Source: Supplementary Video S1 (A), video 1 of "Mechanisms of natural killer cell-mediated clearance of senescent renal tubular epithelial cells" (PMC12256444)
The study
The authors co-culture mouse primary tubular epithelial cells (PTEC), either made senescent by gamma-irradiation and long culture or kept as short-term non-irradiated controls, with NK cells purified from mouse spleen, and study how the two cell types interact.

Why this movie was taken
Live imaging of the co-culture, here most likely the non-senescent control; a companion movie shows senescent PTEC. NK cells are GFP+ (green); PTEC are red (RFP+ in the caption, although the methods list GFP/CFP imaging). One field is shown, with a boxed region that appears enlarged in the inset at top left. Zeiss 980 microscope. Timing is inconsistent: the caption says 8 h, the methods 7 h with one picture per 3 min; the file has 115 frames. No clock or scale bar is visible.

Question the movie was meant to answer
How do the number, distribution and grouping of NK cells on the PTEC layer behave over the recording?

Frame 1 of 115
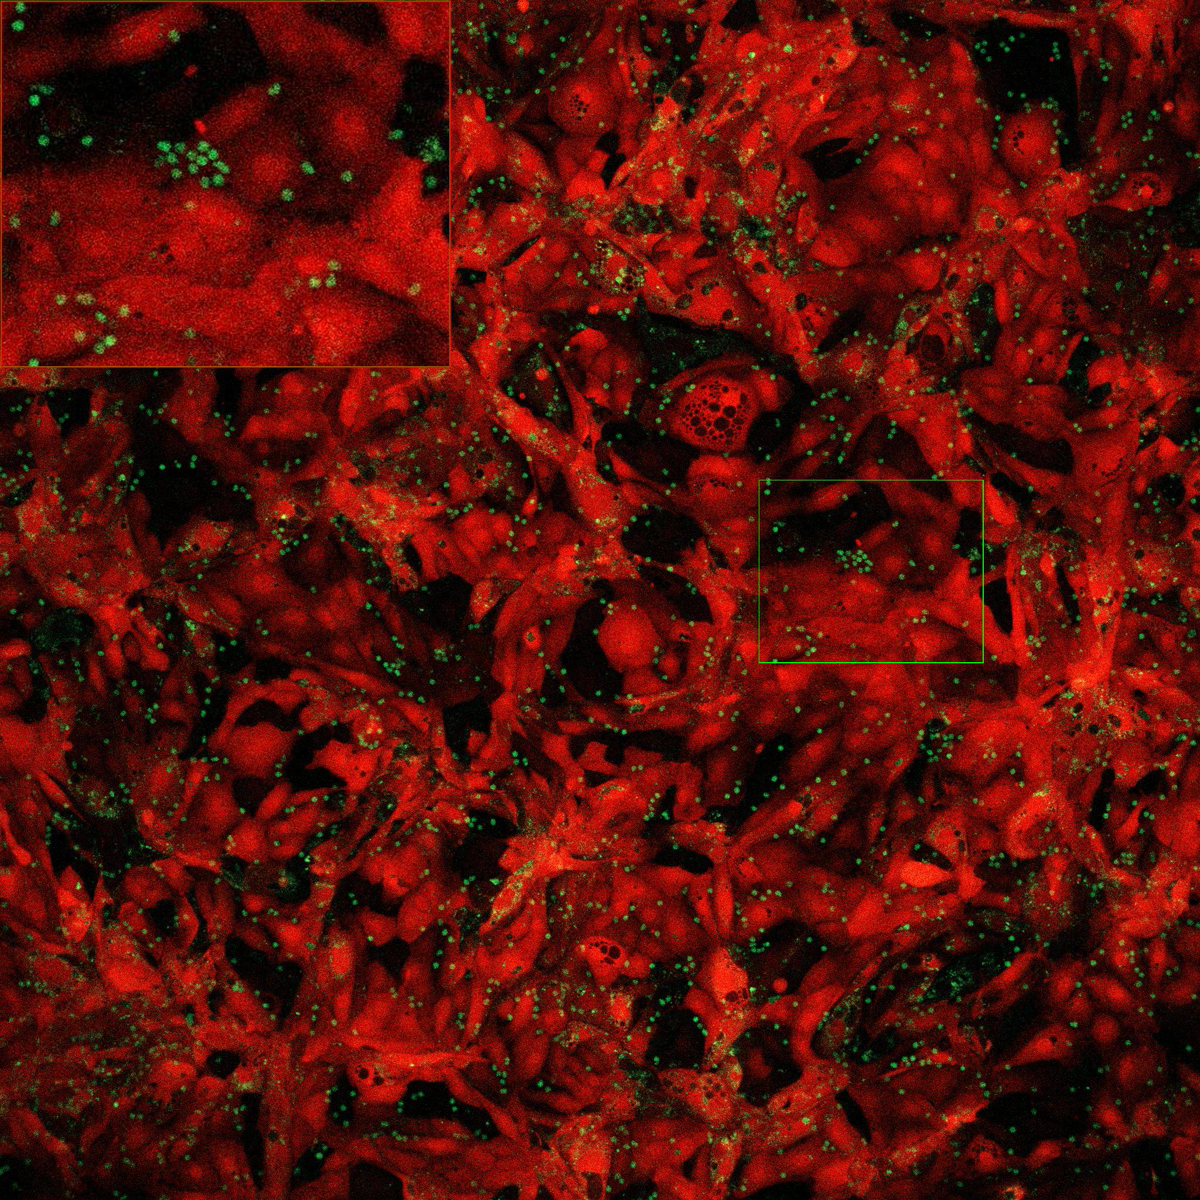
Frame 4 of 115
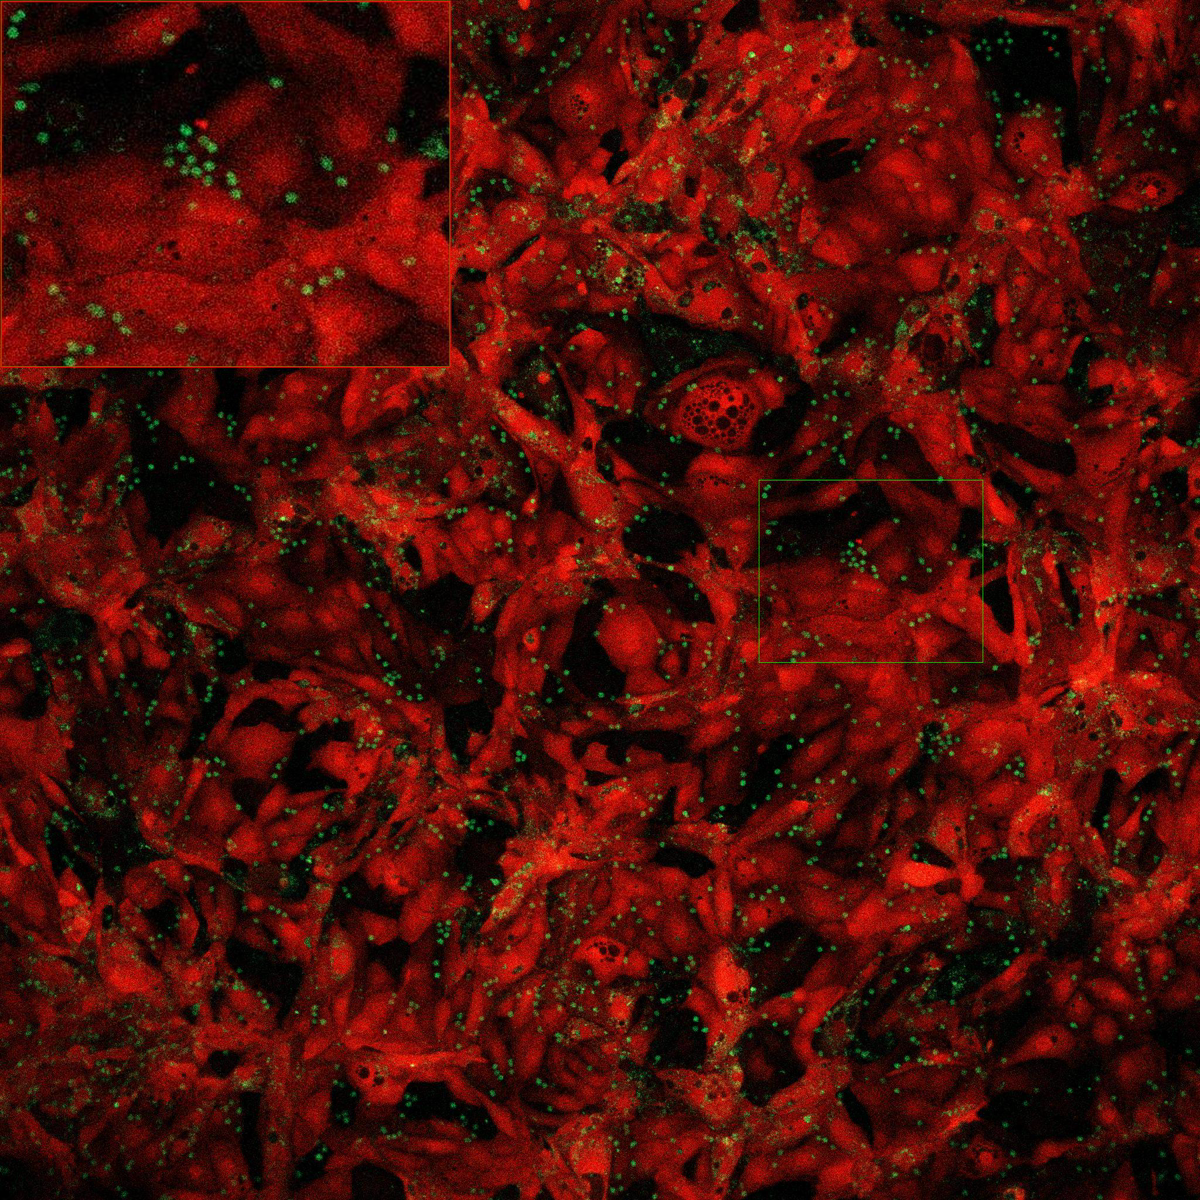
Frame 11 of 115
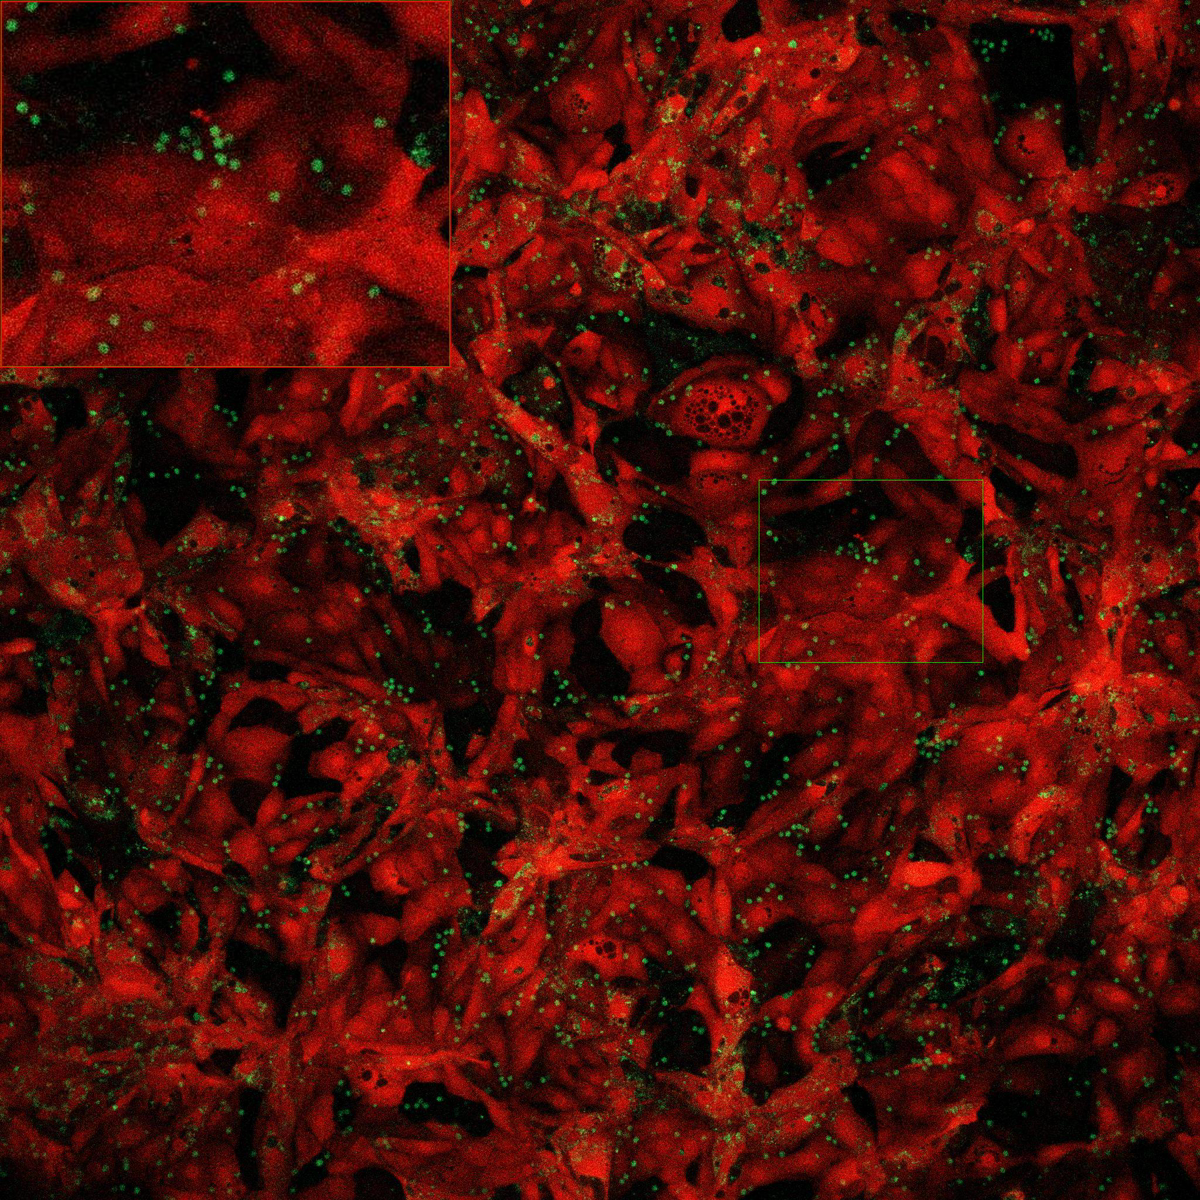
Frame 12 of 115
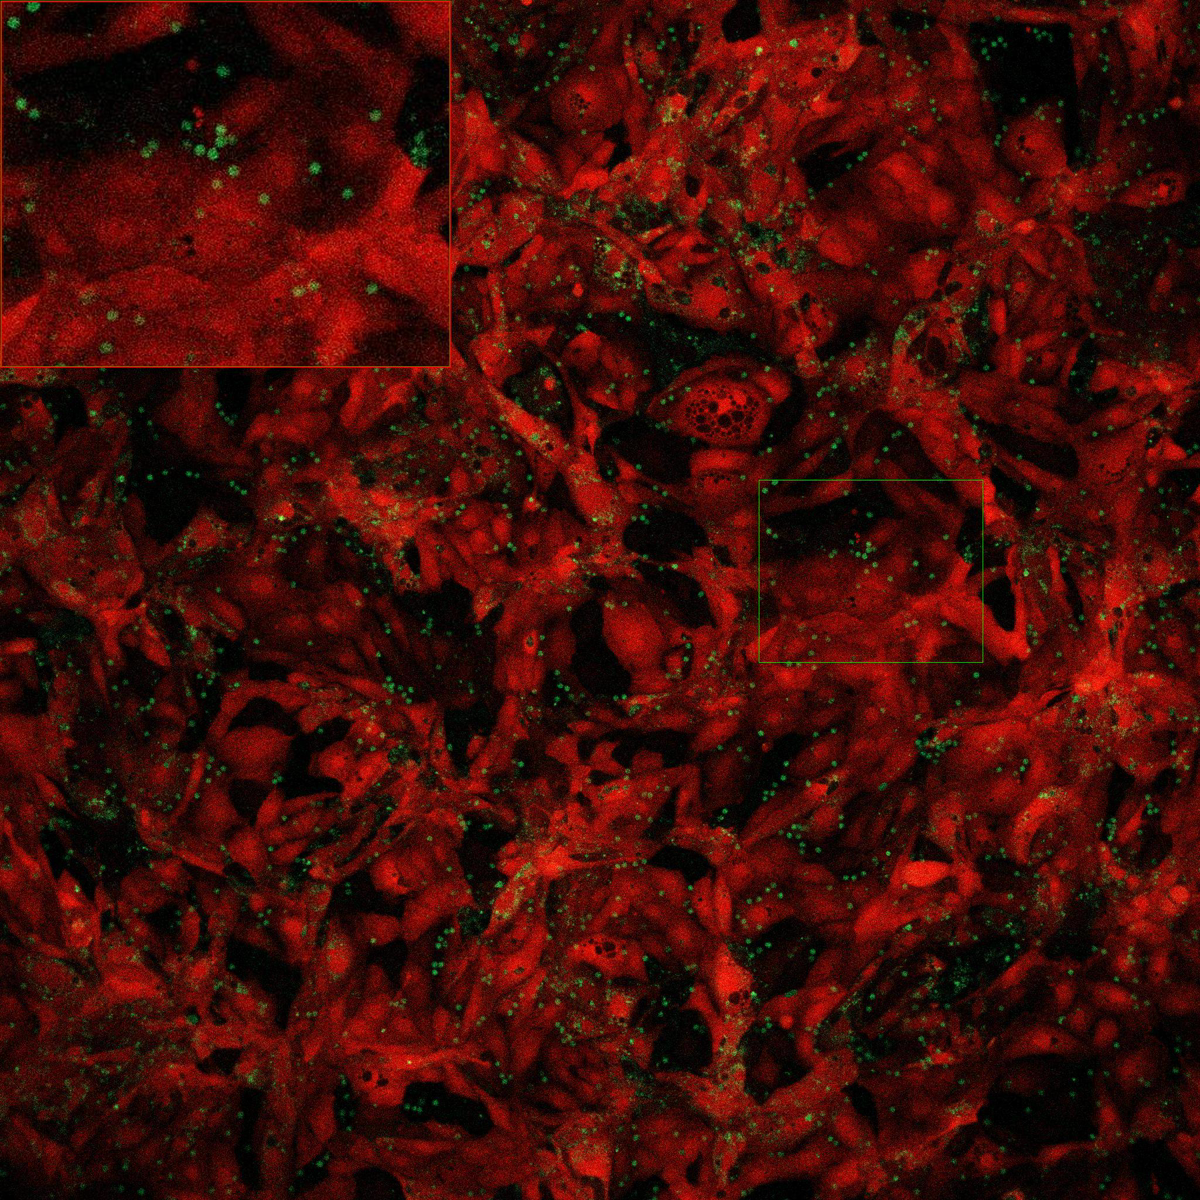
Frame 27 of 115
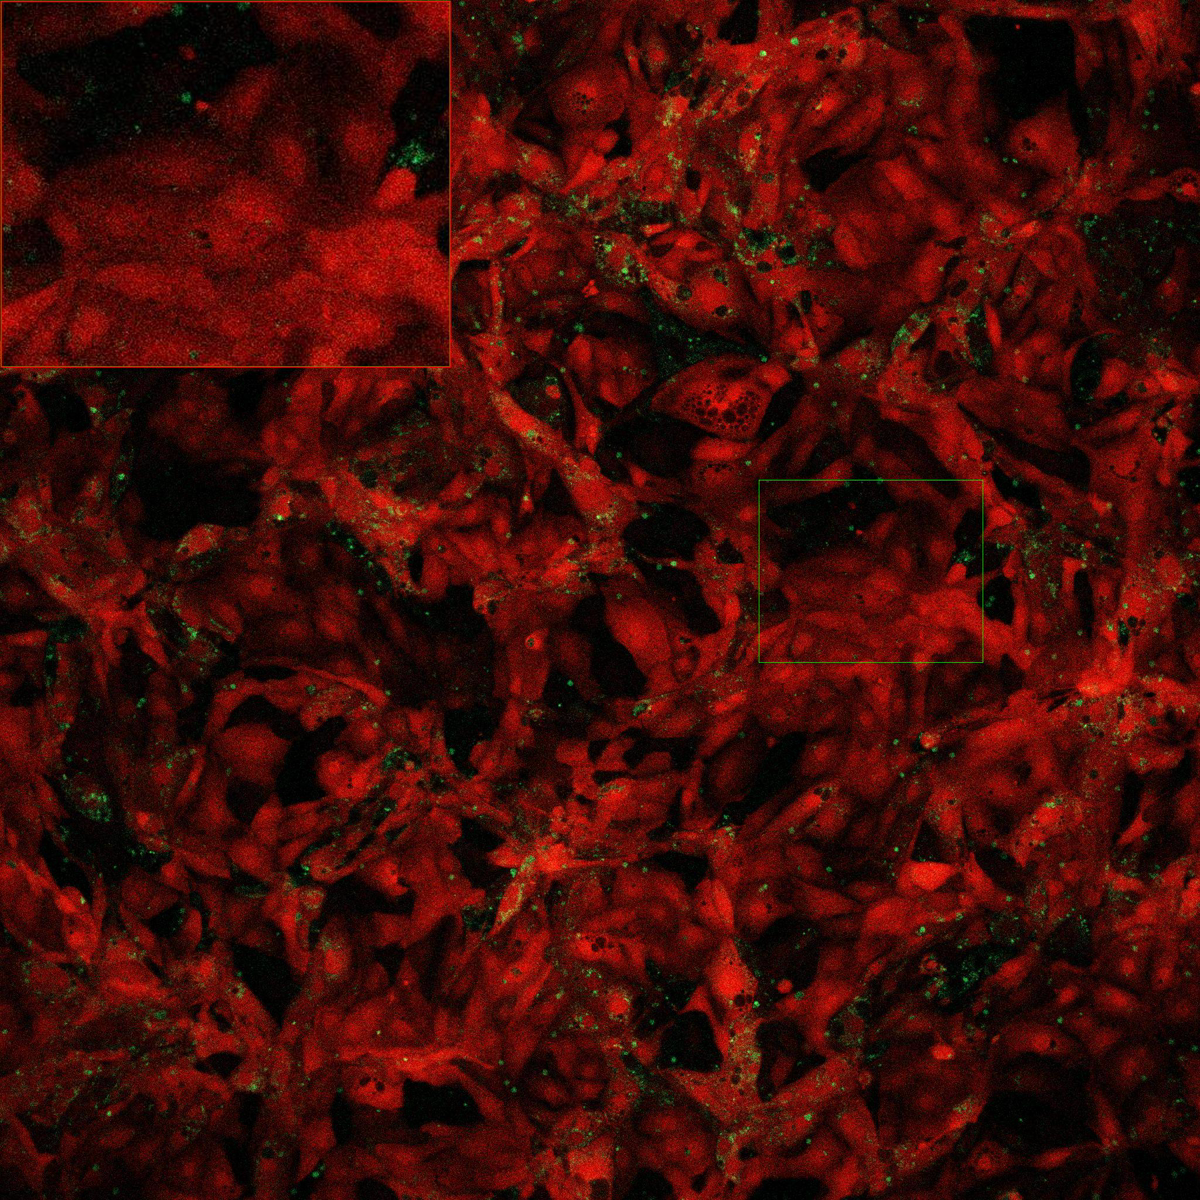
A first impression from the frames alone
NK cells hold nearly full GFP brightness, then vanish singly where they lie within one or two images. Seen in frames: single NK cells fade abruptly while neighbours stay bright and the epithelium stays sharp. Bleaching or focus drift would dim neighbours together. Established: a cytosolic fluorescent protein escapes quickly once a plasma membrane is breached. Inference: all-or-none membrane failure of individual NK cells (lytic death), or sudden lifting out of the plane. If it is lysis, the apparent disengagement of NK cells from control epithelium would really be NK death, which would change how the co-culture is read.

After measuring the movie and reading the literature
NK cells go dark one by one
In the movie most likely showing healthy kidney cells, 448 of 538 cleanly tracked natural killer cells held steady brightness and then went dark within one or two images without moving off, independently of their neighbours; this fits sudden membrane failure, but no death marker was used and cells lifting out of focus cannot be excluded.

The tests that would settle whether these NK cells die (a dead-cell dye, Z-stacks, recovery of floating cells) are absent, and one check went against the lysis reading. What follows is therefore firm on the event and open on its cause.

NK cells do not fade gradually; they switch off. Of 34 bodies bright in the inset at frame 8, 22 could be judged where they lay: 13 fell within one or two frames, 7 in three and 2 in four; 5 left at the edge, 6 were ambiguous and 1 stayed. In the full field 538 clean losses keep a flat plateau and then pass through 0.81, 0.17 and 0.04 of it; 448 fall in one or two frames. That set is selected for complete loss; the looser set is noisier. The cells do not step aside as they go. In frames 7-30 there are 325 in-place fade-outs and 34 fade-ins, so the process is mainly one-way.

Common causes fit poorly. Plateaus do not decline, as bleaching requires. Epithelial texture and static granules hold through the loss. Neighbours are no more synchronous than shuffled cells, and cells over gaps (91) and over epithelium (221) share a median loss frame of 19, although focus drift or killing by the cell beneath should separate them.

Two private events remain. Membrane failure would empty a cell of cytosolic GFP at once, as dye-verified macrophage lysis shows (PMC5682879). Detachment out of the section would also dim single cells. Fading bodies are 1.20 times wider, which I first took as possible swelling; but fade-ins, which cannot be lysis, are 1.33 times wider, so width does not discriminate. The 10 to 1 asymmetry and lack of sideways movement lean to lysis, about 55 to 35.

Video2 shows in-place fades above its reversed control (391 to 152), with a lower early hazard. One well each, differing in age, density and imaging, cannot establish a condition effect.

The paper already reports a strong NK decrease on control PTEC, reads it as poorer survival and uses GFP as a survival marker; Figure 1H gives only 0 and 8 h, and Figures 2-5 and S1 do not address NK viability. What remains new is the abrupt single-cell form, its timing and its independence. It sharpens the authors' reading and does not overturn it. An NK-only well with a dead-cell dye would decide.

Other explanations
1. Intact cells lifting out of the optical section, about 35%. For: fade-ins exist and look similar; cells are round and shift between frames; 2-4 frame fades are natural for axial movement; source methods place NK cells on the layer without fixing them. Against: about 10 to 1 excess of exits over entries, no lateral step, few returns (67 clean appearances against 538 losses). One-way detachment would still fit.
2. Focus drift, about 5%. For: one-way loss. Against: red lag-6 correlation 0.920-0.928, texture and gap fraction steady, static granules not dimming through the loss (34.8 at frame 13, 33.8 at 25); no x/y gradient in the clean set; no gap-epithelium difference. Granule contrast does fall late (37.4 near frame 69 to about 22-26 at the end), after the event.
3. Bleaching, <1%: plateaus flat. The slight upward slope may come from normalising green to red.
4. Display steps, <1%: e.g. frame 12 scales both channels by about 0.86-0.88.
5. Tracking breaks: bounded by the reversed movie, about 10% of events in frames 7-30.
6. Contact killing or engulfment by the epithelial cell beneath, <5%: equal timing over gaps (91) and epithelium (221). Only timing was compared, not risk per cell present. Soluble epithelial factors are untested.

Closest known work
Nearest for the event: PMC5682879 (opened, passages): GFP+ macrophages lose GFP precipitously after dye-verified pyroptotic permeabilisation; same optical signature, but other cell type, known trigger and a death dye.
Nearest for the system: PMC12256444 (source, opened): same movie, endpoint loss read as survival.
PMC8330931 (opened, passages): less than 5% of NK cells undergo autolysis during target engagement unless membrane packing is disrupted; differs in needing target-induced degranulation.
PMC3945532 (opened, passages): NK migration and contacts over >8 h; no matching wave of loss in the passages read.
Not opened: PMC12547243, PMC8954966.
Left as new: the single-cell time course, timing and independence of the NK loss in this co-culture. Ten searches or fewer, so absence from print is weakly supported.

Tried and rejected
Broadening as a sign of swelling (p=0.0009): rejected, because fade-ins broaden more. Loose tracking gave a red-brightness correlation with loss time (rho 0.16) and a weak x trend (rho 0.06, p=0.02); in the clean set these were rho 0.09, p=0.09 and p=0.32. Neighbour synchrony at <20 px (6.86 versus 7.92) lay inside the null. In Video2 track ends correlate with red (rho 0.43), i.e. tracks near bright PTEC last longer, and its plateau slopes down 0.24% per frame; both are confounded by motion and unnormalised intensity and were not used. Checks failed or returned nothing and support no claim. Power of the synchrony test to detect focus drift was not simulated.

